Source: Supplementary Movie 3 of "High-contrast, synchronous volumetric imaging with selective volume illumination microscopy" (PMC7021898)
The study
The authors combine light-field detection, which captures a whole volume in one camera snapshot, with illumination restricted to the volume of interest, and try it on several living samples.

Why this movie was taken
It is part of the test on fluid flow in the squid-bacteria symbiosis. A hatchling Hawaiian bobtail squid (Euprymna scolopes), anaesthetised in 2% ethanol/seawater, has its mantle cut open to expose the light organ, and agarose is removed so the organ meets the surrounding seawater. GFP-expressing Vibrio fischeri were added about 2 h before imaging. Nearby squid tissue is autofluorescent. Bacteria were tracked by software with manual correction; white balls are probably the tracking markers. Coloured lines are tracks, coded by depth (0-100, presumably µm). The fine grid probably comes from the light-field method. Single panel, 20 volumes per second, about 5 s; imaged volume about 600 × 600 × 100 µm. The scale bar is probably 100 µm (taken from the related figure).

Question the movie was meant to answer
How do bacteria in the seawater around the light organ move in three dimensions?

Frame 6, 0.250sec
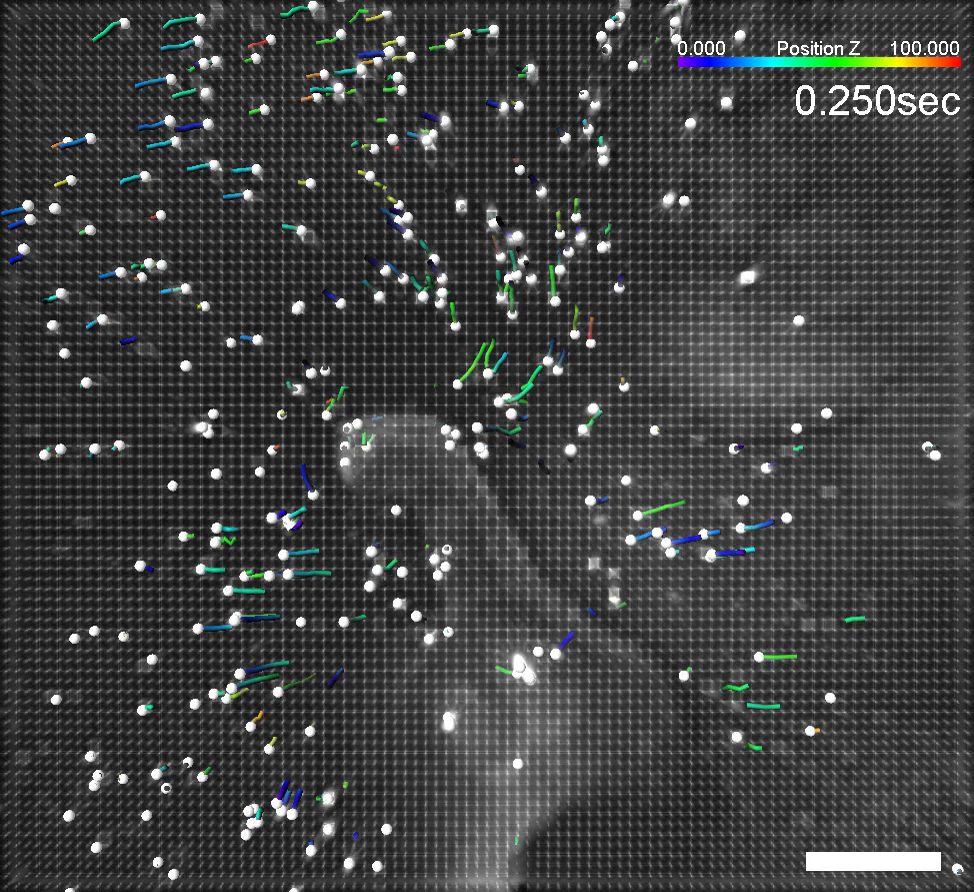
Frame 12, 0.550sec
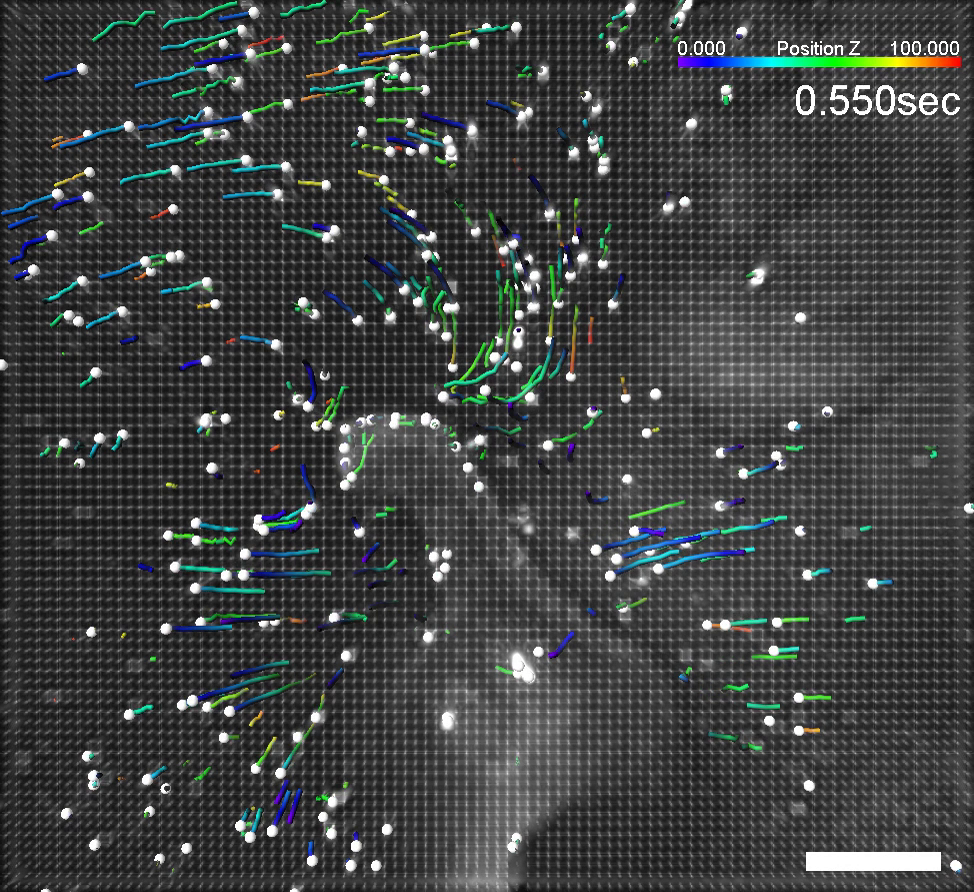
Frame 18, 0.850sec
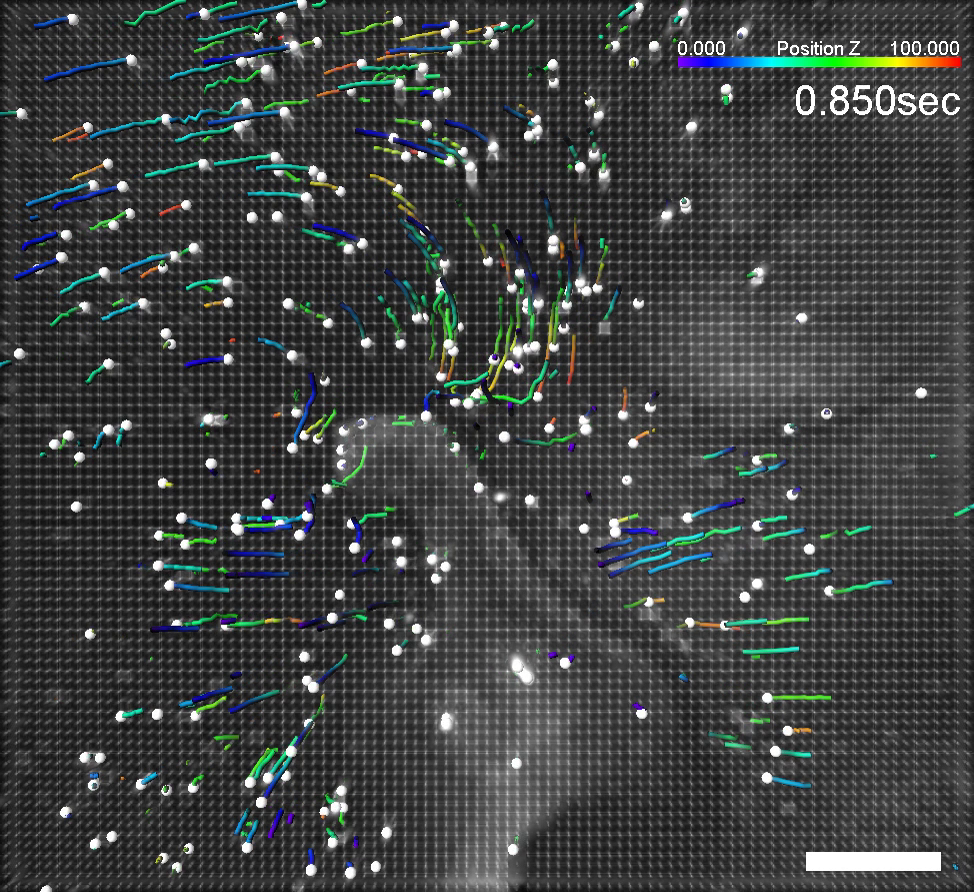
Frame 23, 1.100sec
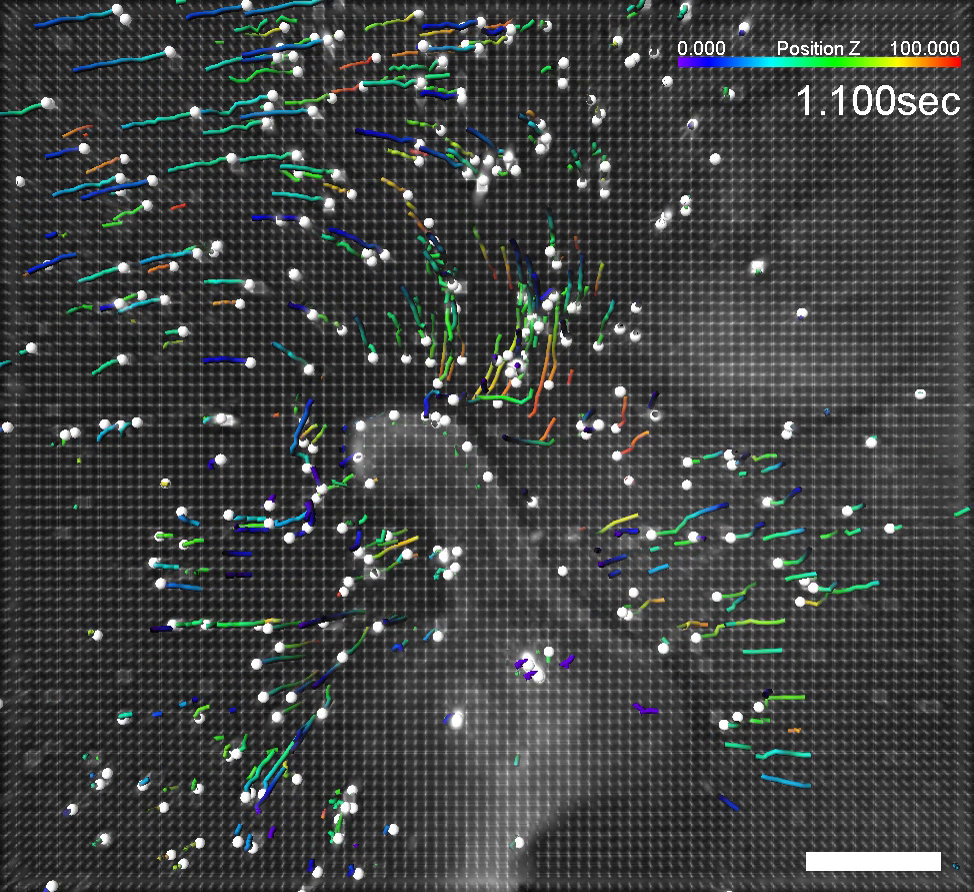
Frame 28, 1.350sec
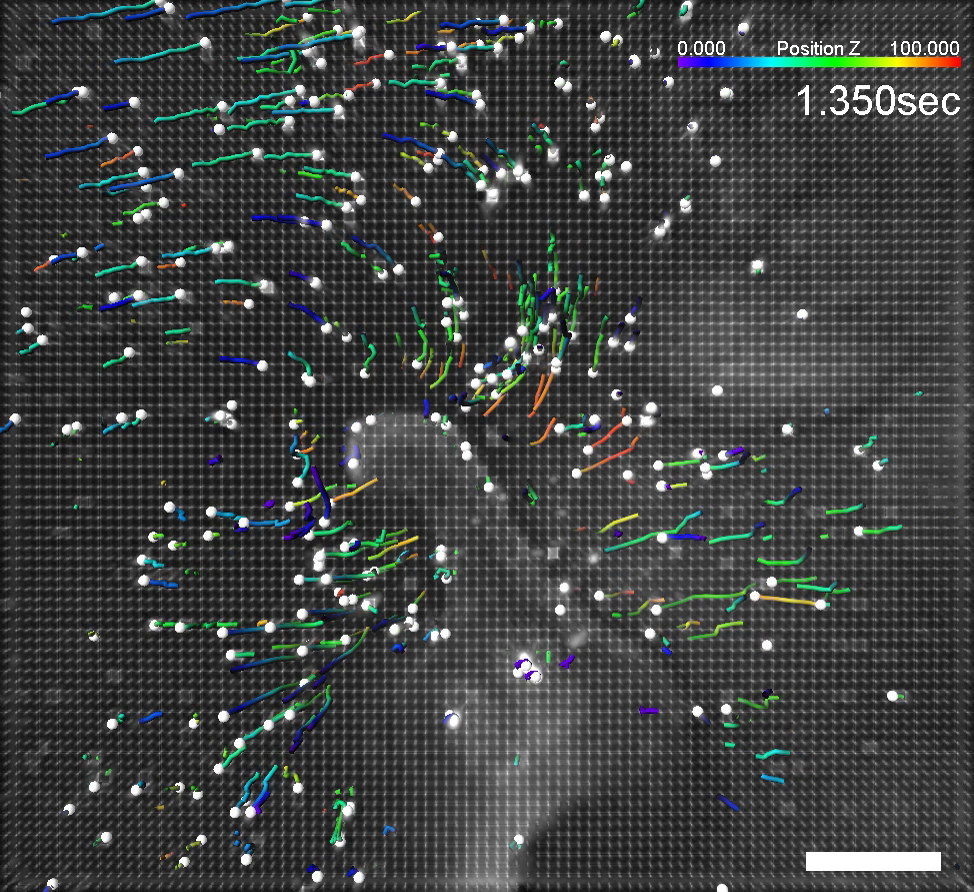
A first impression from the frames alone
Fan-shaped paths suggest a planar source on one side and a sink on the other, with exchange in depth. Outflow paths spread from near the concave pocket, from sideways beside the tip end to steeply baseward near the base, while convex paths converge from both ends of the flank. Outflow slows as it spreads. Water is incompressible, so net spreading or convergence within the plane must be balanced along Z. This gives independent support for flow past the shaft in depth without needing any single cell to be followed across.

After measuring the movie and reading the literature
Water drawn to one flank leaves the other
In one baby squid, water converges on the tip and probably the outer flank of a light-organ arm and emerges from its inner pocket, with only a few per cent of the outflow coming round the tip in the imaged plane, so most must arrive through depth, although no cell was seen to cross and the spreading fan itself is not the source.

The arm of a hatchling squid's light organ stirs the seawater around it. The first reader saw paths fan out on its concave side and converge on its convex side, and inferred a planar source and sink fed through depth. Two tests count against a full confirmation: continuity does not close at the concave wall, and no cell, of 1,199 tracks, is seen to pass from the right flank to the left side.

The geometry is right. The inference from it is not. In the outer fan, slowing outweighs spreading: in-plane divergence is about -0.55 per second in both boxes (50 and 53 tracks), so the visible fan is an in-plane sink. The source is a strip along the pocket margin, clear in two of three near boxes when depth is fitted. The clearest sink is at the tip; the near convex flank is a sink by velocimetry but uncertain in tracks.

Depth exchange is real. In open water, tip, eddy and outer fan the depth gradient cancels the in-plane divergence within error, so the outer jet converges in-plane because it spreads in depth. Of 71 near-left tracks 89% fall in z, while 82% of 83 far-right tracks rise; close to the flank there is no preference.

The stronger argument is flux. About 900-1,900 um2/s passes round the tip in the plane, against about 19,000 leaving. Of 57 streamlines traced back from the outflow line, 4 come round the tip and 53 stop at the wall or lose data there. None of 46 tracks crossing that line starts near the tip, though tracks are short. Velocimetry gives 1-6%. At middle and high z the share is about 13%; at low z the tip line is too thinly covered to say. Most outflow must therefore arrive through depth. That it is the water that entered on the right is plausible from rough balance, not shown. The route and the role of cilia are untested.

Velocimetry gives the same signs in four of four windows over 15 seconds, but movies 1-3 are one recording: one animal.

Fig. 3c and Supplementary Fig. 6c,d plot these tracks by depth and speed; the text read gives no divergence or flux analysis. The nearest paper opened, PMC9632347, describes cilia-made vortices and a stagnation zone here. The original flow study could not be opened, so novelty is guarded: a measured case of a known kind of pumping, with the 'fan equals source' step corrected.

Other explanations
1. Flat flow with fanning balanced by slowing, no depth exchange (about 0.05). For: whole left fan averages -0.08/s. Against: strong opposite zones hidden in that average, in 4 of 4 windows; 63 of 71 near-left tracks fall in z (89%).

2. Near-wall divergence is a detection bias from slow, stuck or missed cells (about 0.2 for its size). For: no closure; 3-12 single tracks per near-wall box with no clear acceleration; back-traced streamlines stop where data stop. Against: survives removing slow tracks; velocimetry agrees. It does not explain the low flux round the tip.

3. Outflow fed from depth in the pocket, from the base or a neighbouring structure, not the convex side (about 0.25). For: no cell crosses; 35 of 43 outflow tracks fall in z, so they come from higher z, origin unseen. Against: flank plus tip inflow (about 21,000-25,000) is close to outflow plus base loss (about 21,500); but coverage on the right is incomplete and depth-averaged budgets are not a mass balance.

4. Tilted or distorted z (about 0.05). For: readings plateau near 10 and 56. Against: leftward flow has opposite z velocity on the two sides; open regions close.

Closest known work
PMC9632347 (Gundlach 2022, opened, passages read): nearest opened. Two ciliated appendages per side with long metachronal cilia on outer regions; cilia-made vortices filter particles into a stagnation zone above the pores; incompressible Stokes flow. Same: organ, pumping, vortex. Left as new, in those passages: measured 3D divergence and the share of flow going round one appendage tip.
PMC7021898 (source, opened): plots the tracks without this analysis.
Nawroth 2017, the original flow study cited there: not available under the id tried; it may already describe flow past an appendage.
Searches 24, 25, 28, 32, 33, 34: nothing closer by title and opening.

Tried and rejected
First ball detector failed on a code error, replaced. Large-box linear fits were too coarse: they gave left near +0.25 [-0.22, 0.67] and right near -0.30 [-0.68, 0.04], both including zero. First depth gradients used a hue table that misread deep red as zero; redone. Depth-binned divergence near walls was sparse and inconsistent, including positive values on the near convex flank at z<50 and negative ones at 'L near': against the reading, too few points to decide. Single-cell acceleration near the concave wall: too few tracks, and 'L near' cells mostly slow (12 tracks, 17% speeding up), against simple outflow acceleration. Following cells over the shaft: a few short tracks at both low and high z, no route. First velocimetry run gave no output, rerun.

